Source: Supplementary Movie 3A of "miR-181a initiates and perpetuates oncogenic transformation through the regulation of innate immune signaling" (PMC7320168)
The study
The authors work with human fallopian tube secretory epithelial cells, the proposed cells of origin of high grade serous ovarian cancer. They stably overexpress the microRNA miR-181a and ask how this affects growth, nuclei, cell division and the genome.

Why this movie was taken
It is part of the live imaging of cell division and daughter cell fate. The cells are the FT237 line, immortalised with hTERT, TP53 knockdown and mutant CDK4 (R24C), and here overexpressing miR-181a. Histone H2B-GFP, delivered by a BacMam reagent, labels chromatin (green). This file shows the GFP channel alone, in a single panel; a merged version is a separate movie. Imaging was on a Leica DMI6000 inverted microscope with a live cell incubation chamber, one image every 2 min. The printed clock (h:min:s) runs from 0 to about 13 h 04 min. No scale is given. The control cells are not in this movie.

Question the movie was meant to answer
How do the chromatin and nuclei of miR-181a overexpressing cells look and behave before, during and after cell division?

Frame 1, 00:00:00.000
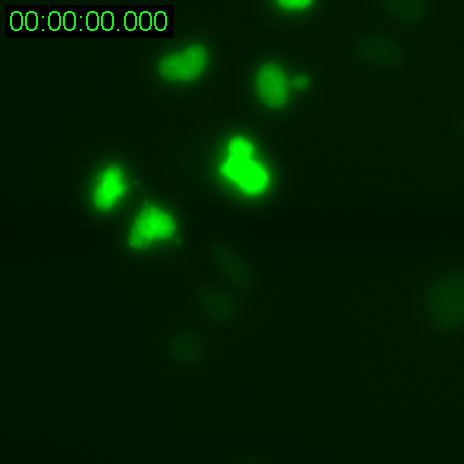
These fallopian tube secretory cells carry H2B-GFP in their nucleosomes, so the signal shows chromatin, while the cytoplasm, spindle and nuclear envelope go unseen. Normally chromatin fills a smooth oval nucleus in interphase, condenses in mitosis, splits into two equal sets and is re-enclosed in one envelope per daughter. Here p53 knockdown weakens the arrest that usually follows faulty division, and CDK4 R24C resists p16 and favours entry into the cycle. The movie asks how chromatin fares through division when miR-181a is added; without the control cells it cannot assign a cause.

At the start, no cell shows a clear metaphase plate or anaphase, yet several nuclei are already abnormal. One oval nucleus has a small round chromatin body beside it, a micronucleus or a bleb still joined by a neck. Another is indented into two lobes. Two neighbouring irregular nuclei are linked by a faint, beaded thread, probably a chromatin bridge left from an earlier division, which would make them sisters. The brightest, lobed mass is saturated, so condensed chromatin, overlapping nuclei and high reporter load cannot be separated. The dim nuclei probably took up little BacMam or lie out of focus, so brightness does not measure DNA content between cells.

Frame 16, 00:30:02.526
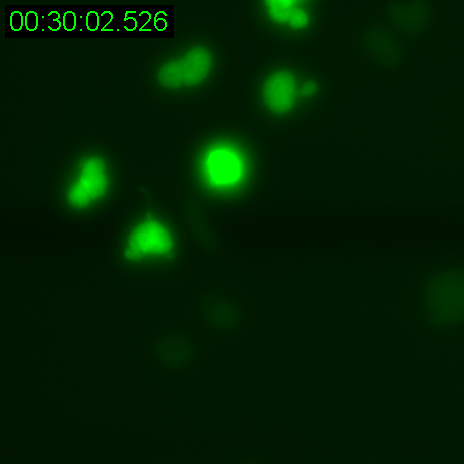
The brightest cell gathers its lobed chromatin into one compact, rounded mass: the smaller lobe is drawn in within about 16 minutes, and the mass then stays compact. This fits preparation for mitosis, when condensation, cell rounding and later envelope breakdown would erase the lobes. Pyknosis or a nucleus turning on end could look the same, and saturation hides any chromosome arms, so only a later plate or anaphase can settle it.

The linked pair drifts apart and the beaded thread between them loses visible continuity at about 20 to 22 minutes, leaving a curved tail on the lower nucleus. This supports a chromatin bridge that broke, probably pulled by the migrating cells, although stretching below detection is possible. The upper partner is now broader, dimmer and more lobed, as expected if chromatin were decondensing after a recent division.

The small chromatin body travels with its oval nucleus, so it belongs to that cell. The two-lobed nucleus has a deeper cleft but does not divide.

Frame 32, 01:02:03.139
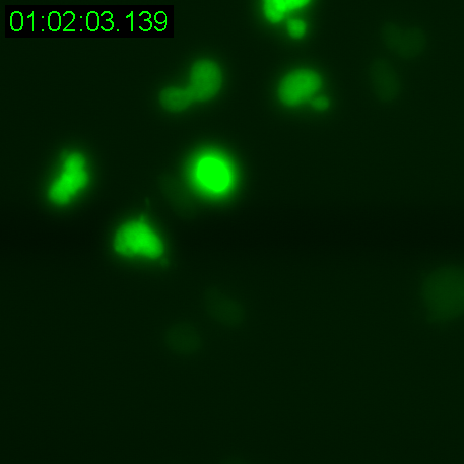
The two-lobed nucleus is being drawn out while in interphase: its lobes move steadily apart and the cleft narrows to a waist, yet the chromatin stays smooth and uncondensed, so this is not anaphase. Cytoskeletal forces in a moving cell are probably stretching a deformable nucleus, although two overlapping nuclei in a binucleate cell sliding apart would look similar.

The brightest cell keeps its chromatin in one compact mass, which becomes oval and changes orientation without splitting. The companion phase-contrast view of this field shows the nucleus still smooth in a flatter cell at about 0:36, then a fully round cell with a ragged chromosome outline by about 0:44. Mitosis is therefore much likelier than pyknosis, and the earlier compaction came before envelope breakdown, so no long delay is evident. Saturation hides any plate.

The former bridge partners stay apart and no thread re-forms, while the lower nucleus's tail straightens and fades, which strengthens the case for breakage. The oval nucleus turns with its small body still close beside it. At the upper edge, a small lobe separates visibly from a lobed nucleus, perhaps becoming a micronucleus, though a thin neck could go undetected.

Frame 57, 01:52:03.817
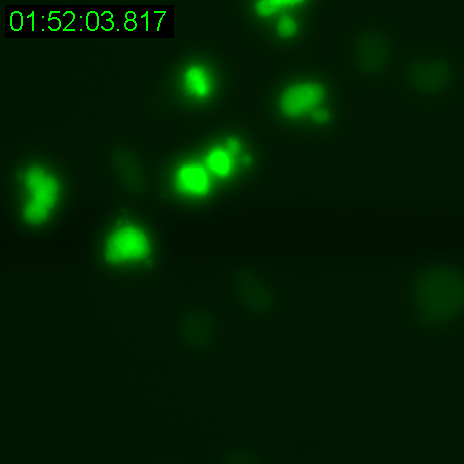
The brightest cell enters anaphase: its single compact chromatin mass elongates at 1:20 and is two masses by 1:24. This confirms mitosis, about an hour after the nucleus compacted but only about 35 to 40 minutes after the cell rounded up. The daughters stay close together, and saturation could hide a bridge between them. Both sets then spread chromatin toward their poles; the lower one largely draws it back in, while the upper ends with small bodies outside its main mass. These could be chromosomes left near the pole, a position from which micronuclei have been seen to form in other cells (PMC2851613), or lobes of a misshapen re-forming nucleus. Early fragmentation is also possible.

The two-lobed nucleus is drawn into one body by 1:28, probably as the cell rounds, and by 1:36 its chromatin is condensed. A C shape, then a ring around a clear centre, fits prometaphase chromosomes encircling the spindle; the current short bar suggests a plate turning edge-on. Its interphase lobes therefore did not prevent mitotic entry.

The oval nucleus and upper-edge nucleus keep their small bodies.

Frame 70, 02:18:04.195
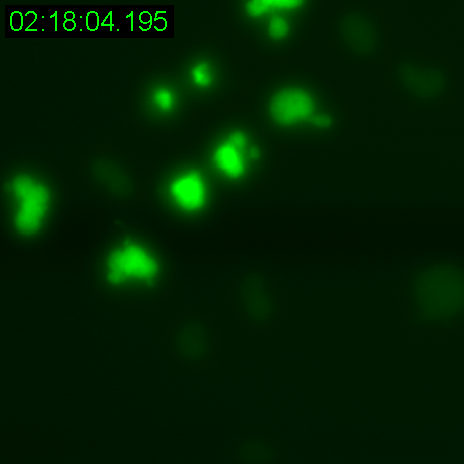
The formerly two-lobed cell completes chromosome segregation: its single condensed mass broadens by 2:10, is two masses by 2:14, and by 2:18 these lie about twice as far apart. Sister cohesion has therefore been lost and the spindle is pulling the sets poleward, probably with anaphase B elongation adding distance. Condensed by 1:36, it took roughly 35 minutes or slightly more to reach anaphase, so no long checkpoint delay is evident. The daughter masses look similar in size and no bridge or laggard shows between them, although a single chromosome or thin thread could be missed. An abnormal interphase shape thus did not prevent a grossly clean division.

The earlier daughters move apart without a visible connection. The upper one keeps its small outlying chromatin bodies nearly an hour after anaphase, favouring lasting micronuclei or nuclear lobes over a transient stage.

The oval nucleus's small body is now drawn out on a neck, favouring a bud over a free micronucleus. A faint thread still trails from the irregular lower nucleus, probably bridge remnant.

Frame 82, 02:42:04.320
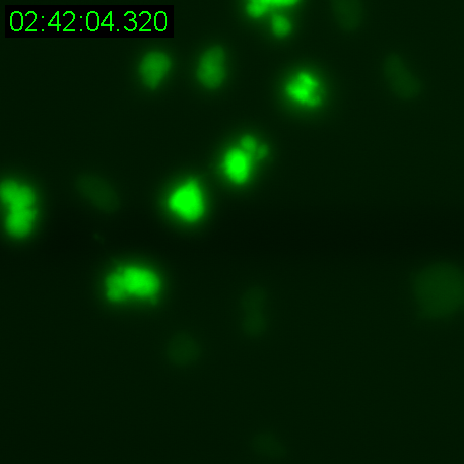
The cell with the budded oval nucleus enters mitosis. Its nucleus rounds up by about 2:30, the chromatin turns granular by 2:34 as chromosomes condense in prophase, and by 2:36 it has contracted into a brighter, clumped mass. That abrupt step probably marks envelope breakdown and prometaphase. The bud becomes compact and bright in step with the main nucleus, touches it by 2:40 and at 2:42 is only a dimmer patch on its edge. Loss of the envelope probably let the spindle gather this chromatin in, although it could simply lie over or behind the mass.

The daughters of the formerly two-lobed cell expand and dim into smooth, separate nuclei within about 28 minutes of anaphase, as expected for decondensation and nuclear re-formation; neither shows a micronucleus. The earlier daughters remain compact and bright over an hour after anaphase, and the upper one keeps two rounded bodies. Slow decondensation is possible, but high reporter load and saturation could contribute. From about 2:36 a very faint row of beads appears in the gap between them, perhaps a thin chromatin bridge, though glare is strong.

The lower irregular nucleus's thread stretches into a short stub and a distant bead, joined by a barely visible strand.

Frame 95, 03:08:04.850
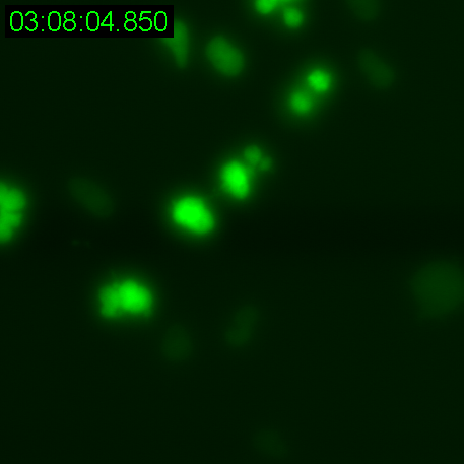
The cell that carried the budded nucleus completes chromosome segregation. Its clumped prometaphase chromatin becomes a compact bar by 2:46, fitting a metaphase plate seen edge-on, then turns broader and rounder from 2:56, and by 3:06 to 3:08 it is two separating masses. Anaphase therefore began around 3:04 to 3:06, about half an hour after the abrupt contraction, with no sign of a long checkpoint arrest. The daughters separate along the bar's earlier long axis, so the spindle and plate probably rotated before segregation. No outlying body or bridge is visible, consistent with the bud's chromatin having joined the spindle, though a small laggard could be missed. The lower set is dimmer and softer, which focus may explain.

The earliest daughters stay bright about 1 h 40 min after anaphase, but the lower one broadens, suggesting slow decondensation. A faint beaded strand now persists in the gap between them, so a chromatin bridge becomes likely. The upper daughter's two bodies also persist, strengthening the case for lasting micronuclei or lobes. The formerly two-lobed cell's daughters remain smooth; one elongates, probably as its cell spreads or migrates. The strand from the irregular lower nucleus to its distant bead thins and can no longer be followed by 3:08.

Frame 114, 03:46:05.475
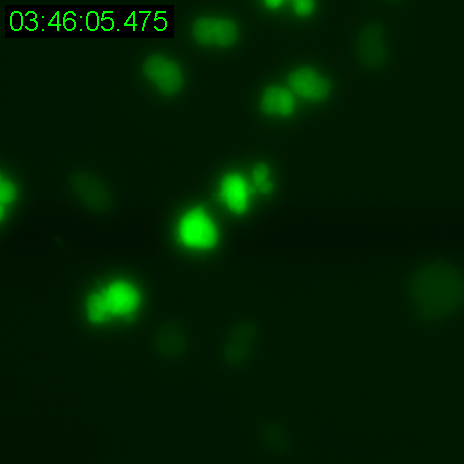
The daughters of the cell that had the budded nucleus leave mitosis and rebuild interphase nuclei. The compact sets separate further by 3:14, then expand and dim, mostly by 3:28, as chromatin decondenses. By 3:46 the nuclei lie side by side again, probably because the cells re-spread after division. No separate micronucleus is visible, but one nucleus is cleft and the other has a small lobe at its far end. The formerly two-lobed cell's daughters, smooth earlier, are now indented too. A grossly clean segregation therefore does not ensure a smooth nucleus; uneven envelope re-formation or cytoskeletal squeezing could shape them.

The earliest daughters are probably joined by a chromatin bridge: a thin beaded strand spans the gap between them, seeming to fork near the upper nucleus. They still look bright and compact about 2 h 20 min after anaphase. Two other divisions opened their chromatin within roughly 40 minutes, so slow or failed decondensation gains weight, though heavy reporter load remains possible. The upper daughter's outlying chromatin now resolves into a cluster of at least two, perhaps three, bodies that shifts around its main nucleus but is not reabsorbed, and a small speck appears beside the lower daughter.

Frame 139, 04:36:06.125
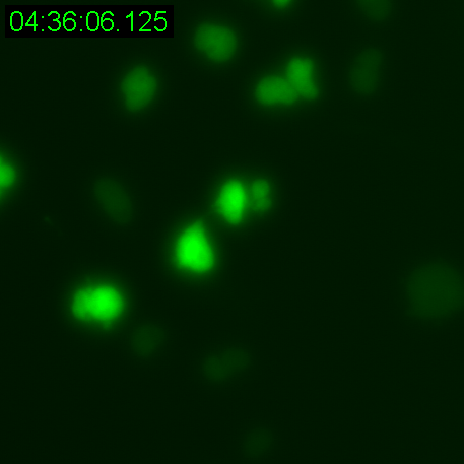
The earliest daughters are tethered by a thin chromatin bridge. As their nuclei move slightly apart, the lower one, blunt at 3:46, is drawn steadily into a taper pointing at its sister, which has a small projection on its facing side, and a faint beaded strand runs from tip to projection. No comparable line separates from the glare between the other sister pairs. Tension on the bridge best explains the taper; in other cells, strong nuclear distortion depends on an intact bridge (PMC12528419). Cytoskeletal pulling in a migrating cell could add to it. The upper daughter's cluster of about three rounded bodies turns but persists over three hours after anaphase, supporting lasting micronuclei or nuclear lobes.

The formerly two-lobed cell's daughters migrate apart and their clefts become shallower, so those indentations are partly reversible, favouring changing mechanical load over a fixed envelope defect. The budded cell's daughters stay in contact; one smooths and elongates while the other becomes notched. The lower irregular nucleus draws its dimmer lobe closer without condensing, and no new division is visible.

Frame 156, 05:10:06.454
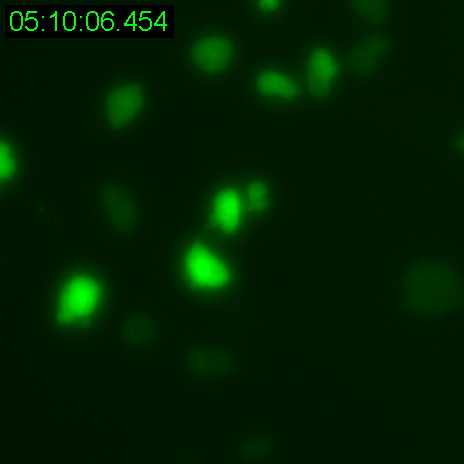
The earliest daughters behave as tethered. Their nuclei shift in broadly the same direction, and the distance between them barely changes. The lower nucleus broadens away from its sister yet keeps a point facing it, and the upper sister keeps a small ragged projection on the facing side. A faint beaded line keeps joining these tips, which fits a thin chromatin bridge lasting more than 3.5 hours after anaphase; what it is made of besides H2B-labelled chromatin cannot be seen. The upper daughter's rounded bodies lag slightly as its main nucleus moves, so they are probably separate micronuclei or only loosely connected lobes.

The budded cell's daughters move apart without a visible bridge, while the notched one elongates and its sister bends. One daughter of the formerly two-lobed cell becomes almost round, further evidence that its indentation was reversible. The lower irregular nucleus turns and draws in its lobe, keeping a small bleb; saturation hides any condensation, but no plate or split shows mitosis.

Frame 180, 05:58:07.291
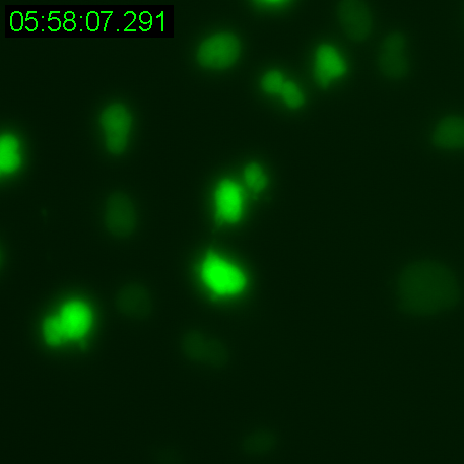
The earliest daughters are still joined by a stretching chromatin bridge. The gap between their nuclei widens by about a third, yet a faint beaded line keeps linking the lower nucleus's point to the upper sister's facing tail across the whole interval. Glare alone should have cleared as the nuclei parted, so the line is a real thread about 4.5 hours after anaphase. At 5:58 it still spans the gap and neither tip recoils, so the chromatin is extending rather than breaking. The upper daughter's cluster of bodies rearranges but persists.

The bent daughter of the budded cell gradually pinches into two lobes joined by a narrow waist. Its chromatin stays uncondensed, so this is interphase reshaping, probably by cytoskeletal force on a soft nucleus. One daughter of the formerly two-lobed cell also gains a waist, echoing its mother's shape.

The lower irregular nucleus pushes its dimmer lobe out again, deepening the cleft; its earlier retraction was therefore reversible and not mitotic entry.

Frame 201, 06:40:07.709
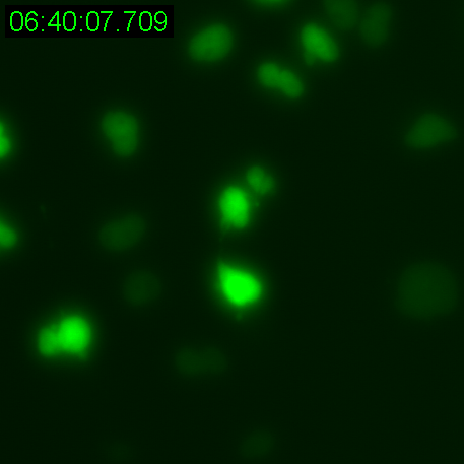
The earliest daughters remain tethered, about five hours after anaphase. The lower nucleus moves away from its sister and is drawn into a teardrop, but its tip stays aimed at the upper sister's facing tail. The gap between the two tips barely widens, and a faint beaded line crosses it throughout. A nucleus deforming while the bridge holds explains this, and the lack of recoil agrees. On its far side, a small bump becomes a separate-looking speck by 6:40, perhaps a chromatin bleb or small micronucleus. The upper daughter keeps its cluster of bodies.

The pinched daughter of the budded cell shortens its cleft and regains a thick waist, so the two-lobed form was reversible reshaping and not nuclear fragmentation. The waisted daughter of the formerly two-lobed cell likewise broadens into a bean shape. The lower irregular nucleus keeps its lobe and bleb. No new mitosis is visible.

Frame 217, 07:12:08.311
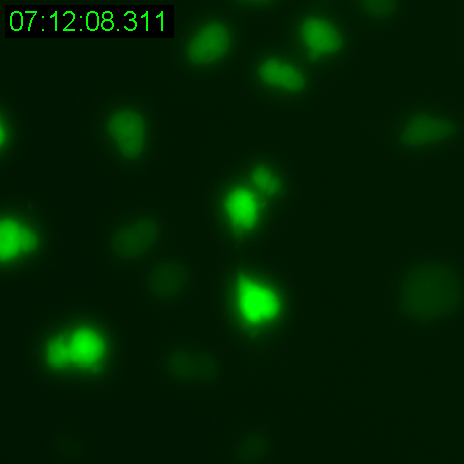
The earliest daughters now both deform along the line that joins them, as expected if a chromatin bridge is pulling on each nucleus about 5.5 hours after anaphase. The main bodies move clearly farther apart, mostly because the lower nucleus moves away, yet the gap between their facing tips widens by only about half as much. The upper daughter's ragged projection lengthens into a streaked tail, and the lower nucleus's point shifts sideways to stay aligned with it. The faint line still crosses the gap, thinner and dimmer than before, and neither tip recoils. Cytoskeletal pulling could contribute, but a shared tether best explains such coordinated tapering. The speck beyond the lower nucleus travels with it, so it probably belongs to that cell. The upper daughter's cluster of bodies also persists and follows its main nucleus.

The previously pinched nucleus stays two-lobed with a broad waist, without fragmenting. The lower irregular nucleus keeps its lobe and bleb, and another bright, lobed nucleus migrates in at the left edge. No new mitosis is visible.

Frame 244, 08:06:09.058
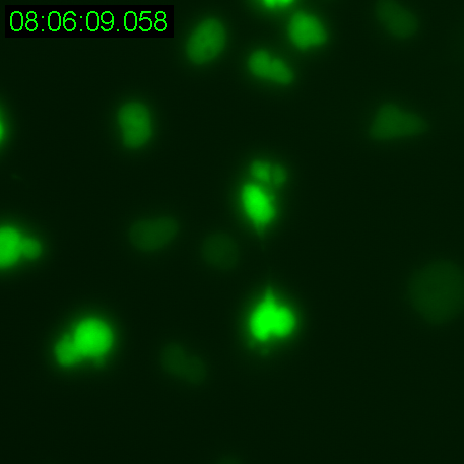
The bridge between the earliest daughters holds while carrying more strain, about 6.7 hours after anaphase. Their main nuclear bodies keep moving apart, and both yield along the shared axis: the upper nucleus elongates, while the lower one's broad point is drawn into a narrow spike that swings to stay aimed at its sister's tail. A faint line still joins the tips at 8:06, though it has become thinner and dimmer as the gap grows, as expected for one chromatin thread being drawn out. The spike has not recoiled, which also argues against a recent break.

The lower nucleus becomes notched on the side away from its sister, with two or three specks beyond it, where one was noted before; these are probably chromatin blebs or small micronuclei. The upper daughter's cluster spreads into more distinct bodies, favouring separate micronuclei over lobes of one nucleus.

The left-edge nucleus's lobe moves outward on a narrower neck. No new mitosis is visible.

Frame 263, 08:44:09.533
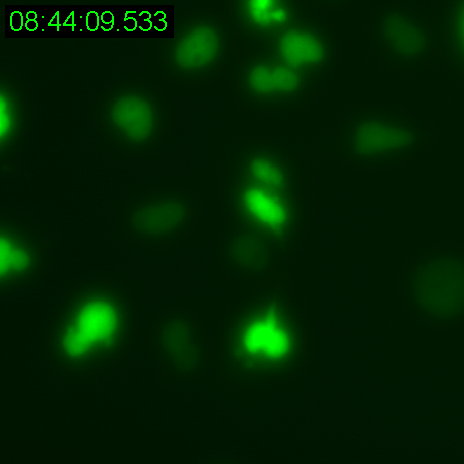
The bridge between the earliest daughters is drawn out close to the limit of detection by about 7.4 hours after anaphase, and their nuclei look more strained than before. The gap between their facing tips widens by about a third, and the thread across it fades from a faint continuous line to faint segments. Even so, the lower nucleus's spike lengthens and narrows, and it tilts the same way as the upper sister's tail swings. A snapped bridge would be expected to let both tips shrink back, so a stretched, still-attached thread is the likeliest reading. Stiff stubs left by a quiet break, or local cytoskeletal pulling, could look the same.

The lower nucleus's cleft deepens on the far side, and its specks shift with it, probably as the nucleus rotates. The upper daughter's spread bodies draw back into one elongated group; this weakens the earlier case for fully separate micronuclei, though overlap could hide gaps.

At the upper edge, a bright cluster of rounded chromatin bodies comes into view in a cell that the companion phase-contrast view shows rounded; a multilobed or micronucleated nucleus and apoptotic fragments cannot yet be distinguished. The pinched nucleus regains a clearer waist. No new mitosis is visible.

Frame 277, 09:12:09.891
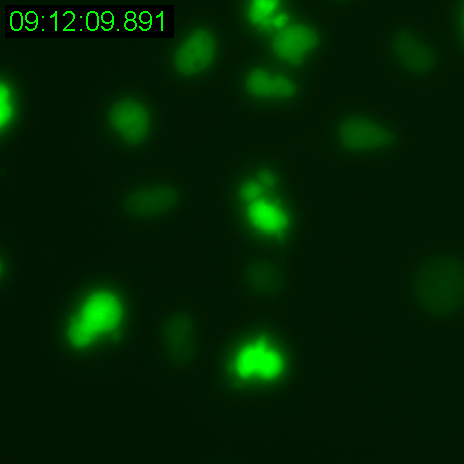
Tension on the bridge between the earliest daughters seems to fall, about 7.8 hours after anaphase, but a break is not yet visible. The lower nucleus's spike shortens by roughly 40 percent between about 8:50 and 9:12, even as the nucleus moves farther from its sister, and the upper main nucleus becomes rounder. This partial recoil supports a load-bearing tether. However, the upper daughter's thin tail keeps about its length, and a very faint filament still rises from the lower spike toward it. A dim neighbouring nucleus has drifted into the gap and hides the place where the two would meet. A hidden break, a thread that slackened or kept paying out chromatin, or a tilt of the nuclei would all fit; retraction over roughly 20 minutes is slow for a snapped elastic thread, though chromatin may relax slowly.

The upper daughter's outlying chromatin separates again into at least two rounded bodies, so its merged look at 8:44 was probably overlap, and micronuclei regain weight.

The upper-edge cluster persists without dispersing, leaving its identity open. No new mitosis is visible.

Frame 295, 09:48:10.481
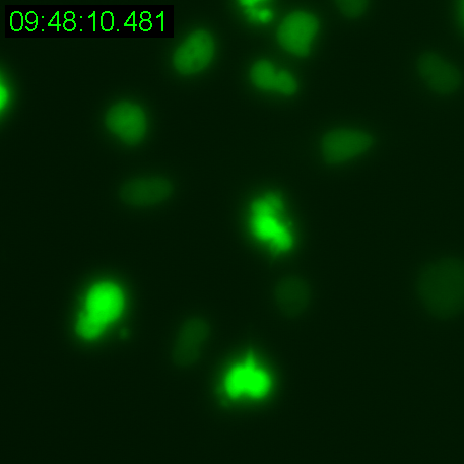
The bridge between the earliest daughters now appears severed. The dim nucleus that hid the middle of the gap drifts aside, and by about 9:42 the stretch between the upper daughter's thin tail and the lower one's filament is empty, with a free end on each side. The thread was already near the detection limit, so a finer link cannot be wholly excluded. The ends persist as stubs instead of retracting, and the lower nucleus's spike sharpens and lengthens again, so spikes alone do not prove tension. The upper main nucleus, rounder at 9:12, elongates and pushes a thick end toward the lower one. Both nuclei shift in the same direction and the gap stays nearly constant, probably through cytoskeletal pulling or shared migration. The upper daughter's rounded bodies gradually close up against its main nucleus, yet remain lumpy; this repeats the earlier gathering, so crowding or overlap is likelier than reabsorption.

The lower irregular nucleus's bleb becomes a distinct speck as the nucleus shifts away, favouring a micronucleus, though a thin neck could remain undetected. The waisted nucleus stays two-lobed without fragmenting, and no new mitosis is visible.

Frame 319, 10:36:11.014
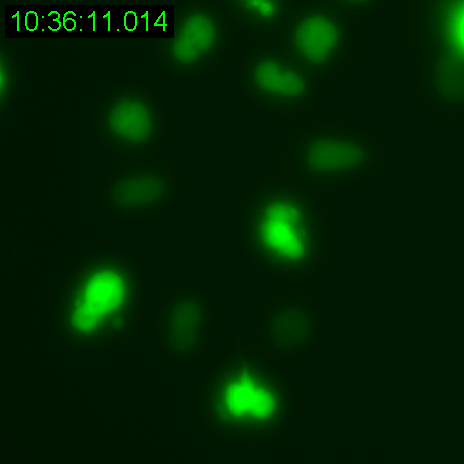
The earliest daughters no longer look like a taut, bridged pair, about nine hours after anaphase. The upper nucleus shifts sideways and the gap between their facing ends widens modestly, but the lower nucleus's spike shortens somewhat and stays nearly upright, no longer swinging to aim at its sister. The fine filaments left on both nuclei now point in directions that would not meet, as expected for the free ends of a broken bridge; the remaining spike may be a stiff chromatin stub or a point of local cytoskeletal pull. The upper daughter's rounded bodies stay lumpy against its main nucleus, so they have not been smoothly reabsorbed.

The lower irregular nucleus draws its lobe outward on a narrower waist, while its separate speck travels alongside, strengthening the case for a micronucleus in the same cell. One daughter of the formerly two-lobed cell, oval before, gradually develops a cleft near the upper edge, although its chromatin stays uncondensed, so this is probably interphase deformation. A very bright nucleus enters at the right edge, too incomplete to interpret. No new mitosis is visible.

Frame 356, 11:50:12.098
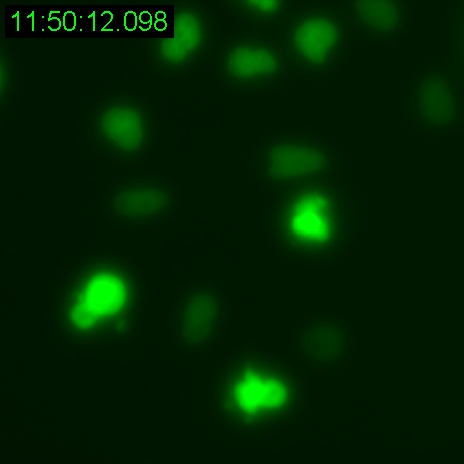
The bridge between the earliest daughters still looks broken, about 10.4 hours after anaphase. The upper nucleus moves farther off and the gap between their facing ends widens until about 11:26, then narrows a little, yet neither nucleus is drawn out: the upper one's thick end shortens into a compact, blocky body, while the lower nucleus's spike becomes a short, broad point leaning away from its sister. Thin filaments linger on both without meeting, so the stubs of the thread last for hours. A loaded tether should have lengthened and re-aimed both nuclei, although a slack thread below detection is still possible. Both nuclei remain misshapen without it. The lower one keeps its cleft and gains a small projection on its far side, and the upper one keeps a lumpy, notched end, so its outlying chromatin has not been smoothly reabsorbed.

The lower irregular nucleus rounds its main body and lobe, leaving a sharper constriction between them, with its speck still alongside. The waisted daughter of the budded cell stretches, then shortens with a shallower indentation, supporting reversible deformation. No new mitosis is visible.

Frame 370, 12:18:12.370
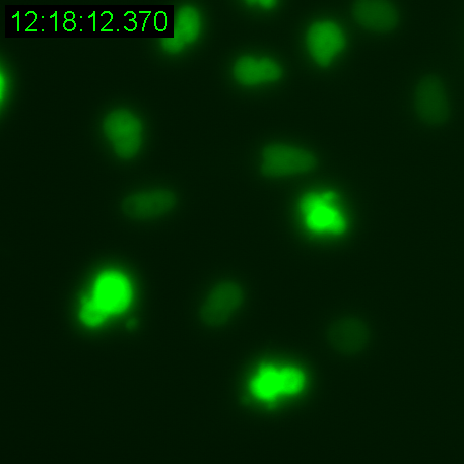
The lower of the earliest daughters loses its thick pointed extension, about 10.9 hours after anaphase, as expected if no loaded chromatin bridge still pulls on it. The broad point shrinks gradually into low bumps, with only a trace of its fine filament left, even though the gap to its sister stays about the same. Both sisters move in the same direction, but two dim neighbouring nuclei move that way too. Local group migration could therefore explain the shared movement, which weakens its value as evidence for a tether.

Loss of the point does not restore a normal nucleus. The lower daughter stays cleft, with faint material on its far side, and the upper one turns slightly, showing a small rounded body at its end away from its sister, probably persistent outlying chromatin.

The lower irregular nucleus draws its lobe slightly closer, while its speck travels with it, again favouring a micronucleus in the same cell. Fainter nuclei bend or elongate modestly without condensing, and no new mitosis is visible.

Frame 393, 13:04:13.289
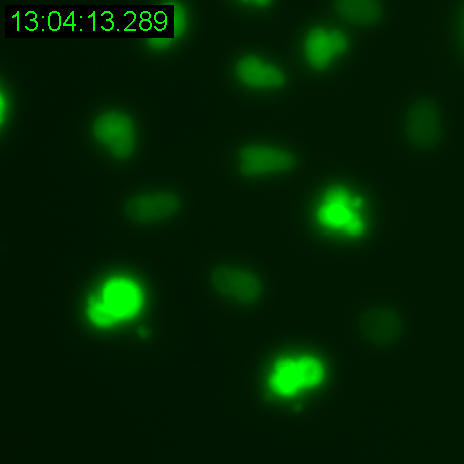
The earliest daughters still carry chromatin outside their main nuclei as the movie ends, about 11.7 hours after anaphase. As the upper daughter reshapes and probably rotates, its small rounded body swings to the side and stands out beside a second blunt lobe, so it is a micronucleus or narrow-necked bud that was never smoothly reabsorbed. The lower daughter stays cleft, and a faint speck beyond its far side now looks detached. No thick point or tail re-forms, although the sisters shift together at a nearly constant distance; a dim neighbour moves the same way, again favouring local migration over a tether.

The lower irregular nucleus tucks its lobe closer to a rounder main body, while its speck travels along. A dim nucleus between these cells turns steadily through roughly a quarter circle, probably by cytoskeletal torque or the whole cell turning. Near the upper edge, the budded cell's other daughter folds into lobes without condensing, so interphase reshaping continues. None of the daughters followed from the three divisions is seen to enter mitosis again.

